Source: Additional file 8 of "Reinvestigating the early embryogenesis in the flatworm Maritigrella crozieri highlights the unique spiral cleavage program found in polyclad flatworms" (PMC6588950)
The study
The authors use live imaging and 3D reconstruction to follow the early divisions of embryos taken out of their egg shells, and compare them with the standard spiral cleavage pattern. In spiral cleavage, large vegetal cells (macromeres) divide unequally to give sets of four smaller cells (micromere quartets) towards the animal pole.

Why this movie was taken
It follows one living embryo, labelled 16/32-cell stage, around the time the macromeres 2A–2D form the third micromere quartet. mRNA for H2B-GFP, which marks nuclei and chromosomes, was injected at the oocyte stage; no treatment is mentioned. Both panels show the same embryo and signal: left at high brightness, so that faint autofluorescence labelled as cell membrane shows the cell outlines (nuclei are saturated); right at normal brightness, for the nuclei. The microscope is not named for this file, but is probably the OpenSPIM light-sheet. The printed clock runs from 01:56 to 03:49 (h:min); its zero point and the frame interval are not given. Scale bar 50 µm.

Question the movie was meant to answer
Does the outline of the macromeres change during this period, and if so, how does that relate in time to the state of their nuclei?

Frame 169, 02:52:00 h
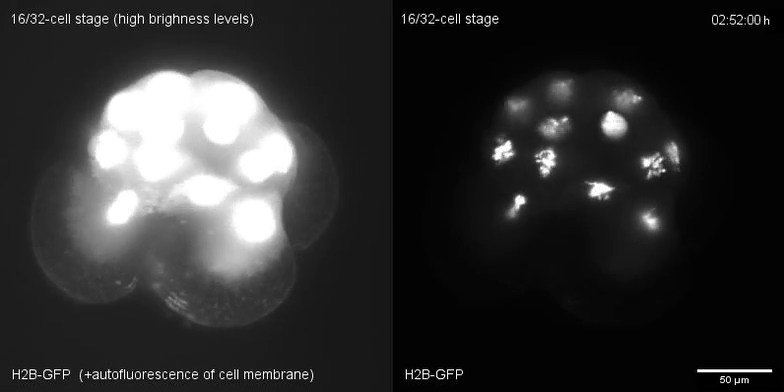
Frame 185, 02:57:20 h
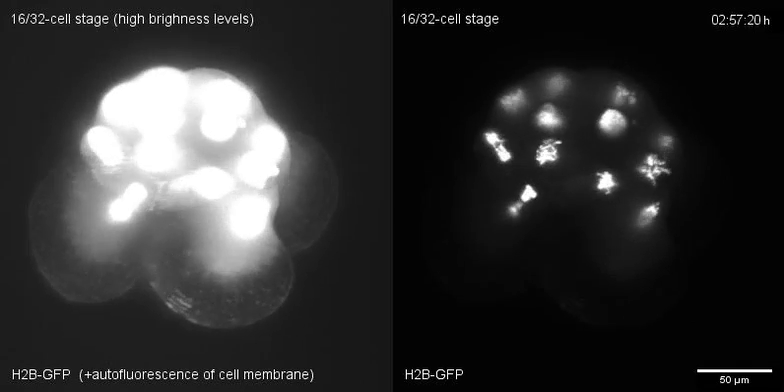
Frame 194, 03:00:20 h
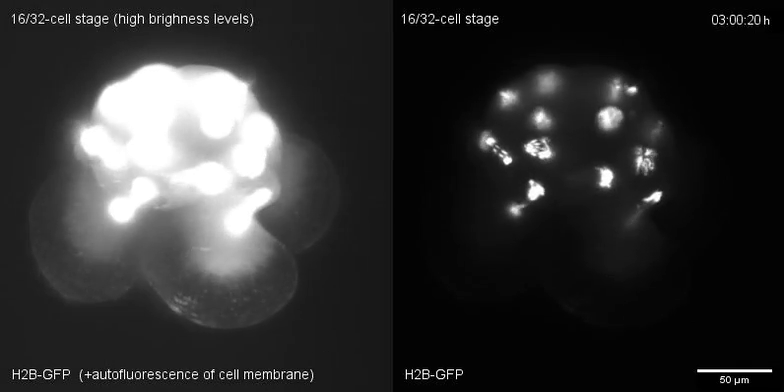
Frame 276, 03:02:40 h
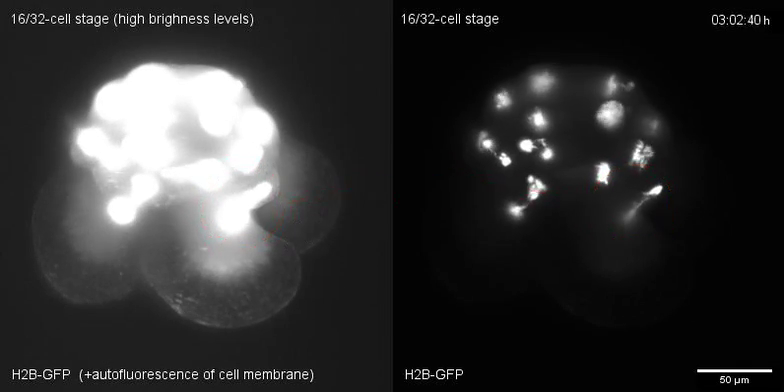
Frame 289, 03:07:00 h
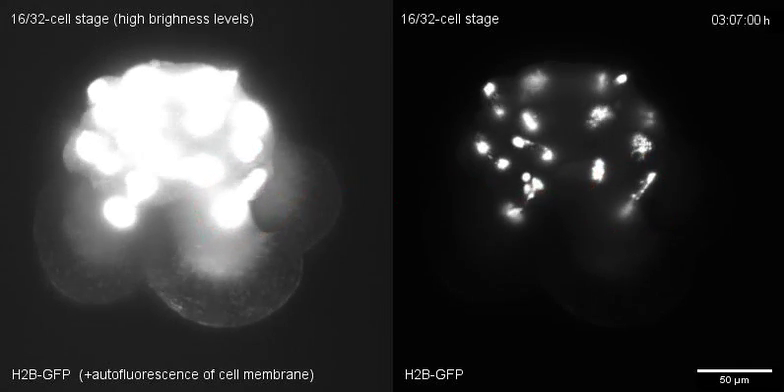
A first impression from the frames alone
One-sided notch and shoulder form during anaphase, then flatten while the chromatin is still bridged: possible furrow regression. Seen: the flank draws in from about 02:50. The notch deepens to nearly 9 µm and a shoulder bulges vegetal to it by 03:02-03:03. By about 03:15 both have largely gone, with strands still joining the chromatin. The notch lies between the animal and vegetal chromatin sets, where a furrow cutting off a third-quartet cell could lie. Inference: this may be a real furrow or polar bulge that later retracts, perhaps because the bridge blocks closure, or a normal transient shape change that pushes yolky cytoplasm vegetally. The authors label the protrusion and anaphase. The early inward movement, the one-sidedness and the relaxation before separation ends go beyond that label. Sliding of the third cell remains a serious alternative.

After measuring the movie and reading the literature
Dividing flatworm cell briefly pinches and bulges
As one large flatworm embryo cell pulls its chromosomes apart, its side folds in between the two chromosome sets and a bulge forms below, then both fade; the authors already traced this in a figure, and whether the cell finished dividing cannot be seen here.

First the limit: whether this cell finished dividing cannot be tested here. No membrane marker or 3D stack shows a boundary between the daughter nuclei, and the one indirect sign I tried, a lasting waist between them, turned out to be mostly nuclear glow.

What is seen, in 1 of 2 macromeres in profile in one embryo, is a striking shape change. As the right macromere enters anaphase, its flank draws in beside the third large cell, a shoulder forms below, and both largely vanish by about 03:15-03:20. The indentation deepens from about 6.5 µm to 15-17 µm between 02:55 and 03:04, then falls to about 2 µm by 03:24. On the outer silhouette the notch goes from 6.0 to 9.4 to 2.4 µm. The early notch is two to three times what glow would give, and the embryo's other edges barely move meanwhile. So neither glow, drift nor a sliding neighbour is its main cause.

One timing needs correcting. At 02:50 the flank is at its resting depth; movement starts at about 02:55-02:57, as the chromatin begins to elongate. The order at the end is as reported: the outer outline relaxes by 03:15, while the strand joining the chromatin sets stays bright until about 03:18 and thins by 03:21.

The cause is inferred. The notch lies level with the chromatin gap, where a cleavage furrow is expected, and it shallows as the outer junction shifts about 18 µm animalward. I favour a normal transient bulge accompanying division. Furrow regression stays possible at about one in ten: the edge does return outward while strands persist. Bridged chromatin is also seen in the left macromere and a middle cell. The left macromere shows bridging without a dent in its outer flank, but its geometry makes it a weak control.

The source paper already shows the event. Additional file 7 traces this very cell's outline from 02:48 to 03:31, with concavity, shoulder and flattening, and states that the deformation tracks anaphase and peaks at 03:07. The text reports protrusions before this division in 17 of 18 embryos. Only the depth, onset and order relative to bridge thinning are added, for one cell. None of three other movies covers this division; one shows a different transient bleb when 4d divides. One-sided furrows and bridge-linked failure of division are known elsewhere, read only as abstracts. A 3D membrane marker followed to the next cycle would settle it.

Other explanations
1. Furrow regression, perhaps because the chromatin bridge blocks closure. For: the notch edge returns outward while strands persist; the late waist is mostly glow; animal chromatin stays compact and lobed while the vegetal nucleus swells. Against: the nuclei do not merge by 03:49, though a binucleate cell need not merge them; the published 32-cell stage has 3q cells, but that is not this embryo. About 12%.
2. Neighbour sliding over the flank. For: the notch lies at a junction, and the outer junction moves. Against: until 03:18 the third cell's outline stays within about 6 px while the flank moves 29 px. From 03:21 that outline moves up to 15 px, so sliding could affect late frames. About 5% as main cause of the notch.
3. Optical or display artefact. For: cytoplasm dims from 156-181 to about 120, late blur, and the glow result for the late waist. Against for the early notch: four grey levels, a gradient edge and the glow model all support it. About 3% for the early notch; likely important after 03:18.
4. Photodamage or histone overexpression. For: bridged chromatin also in the left macromere and a middle cell (by eye, not a full count). Against as cause of the shape change: the paper reports protrusions without embedding and, as a personal observation, inside egg shells. About 5%.

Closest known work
Nearest: PMC6588950 (opened), the source paper: same embryo, same traced outline, same anaphase correlation. Left as new: only depth, onset time and the order of outline relaxation before bridge thinning, in one cell.
PMC3379954 (opened, passages): blebbing common in early polyclad embryos, especially the 1-cell stage; no third-quartet notch in those passages.
PMC4929743 (opened, passages): OpenSPIM of the same species with H2B:GFP and CAAX:GFP through quartet formation; no passage on blebs or protrusions.
PMC4124852 (opened, passages): no relevant passage returned.
PMC12013513 (not opened, abstract): one side of the ring leads in C. elegans zygote cytokinesis.
PMC5192180 (not opened, abstract): DNA retained in the furrow can lead to incomplete abscission and a binucleate cell.

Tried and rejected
Persisting waist as evidence for a surviving furrow: withdrawn, because nuclear glow alone gives 4.3-6.5 of the 5.2-8.7 µm seen at 03:18-03:35. Onset at 02:50: rejected, depth at baseline until about 02:55. Drift and sliding: checked with fixed edges. About 75 near-identical frames at 03:02 are an annotation pause; printed clock used. Left macromere: no dent at the outer flank at level 40; levels 50-90 there follow the brightness gradient and are uninformative. Grey levels 65 and 75 can exaggerate disappearance where cytoplasm dims, so a gradient edge was added. The automatic bridge search picked the wrong row in frames 198, 276, 405 and 415; not used. First script failed on a missing module.

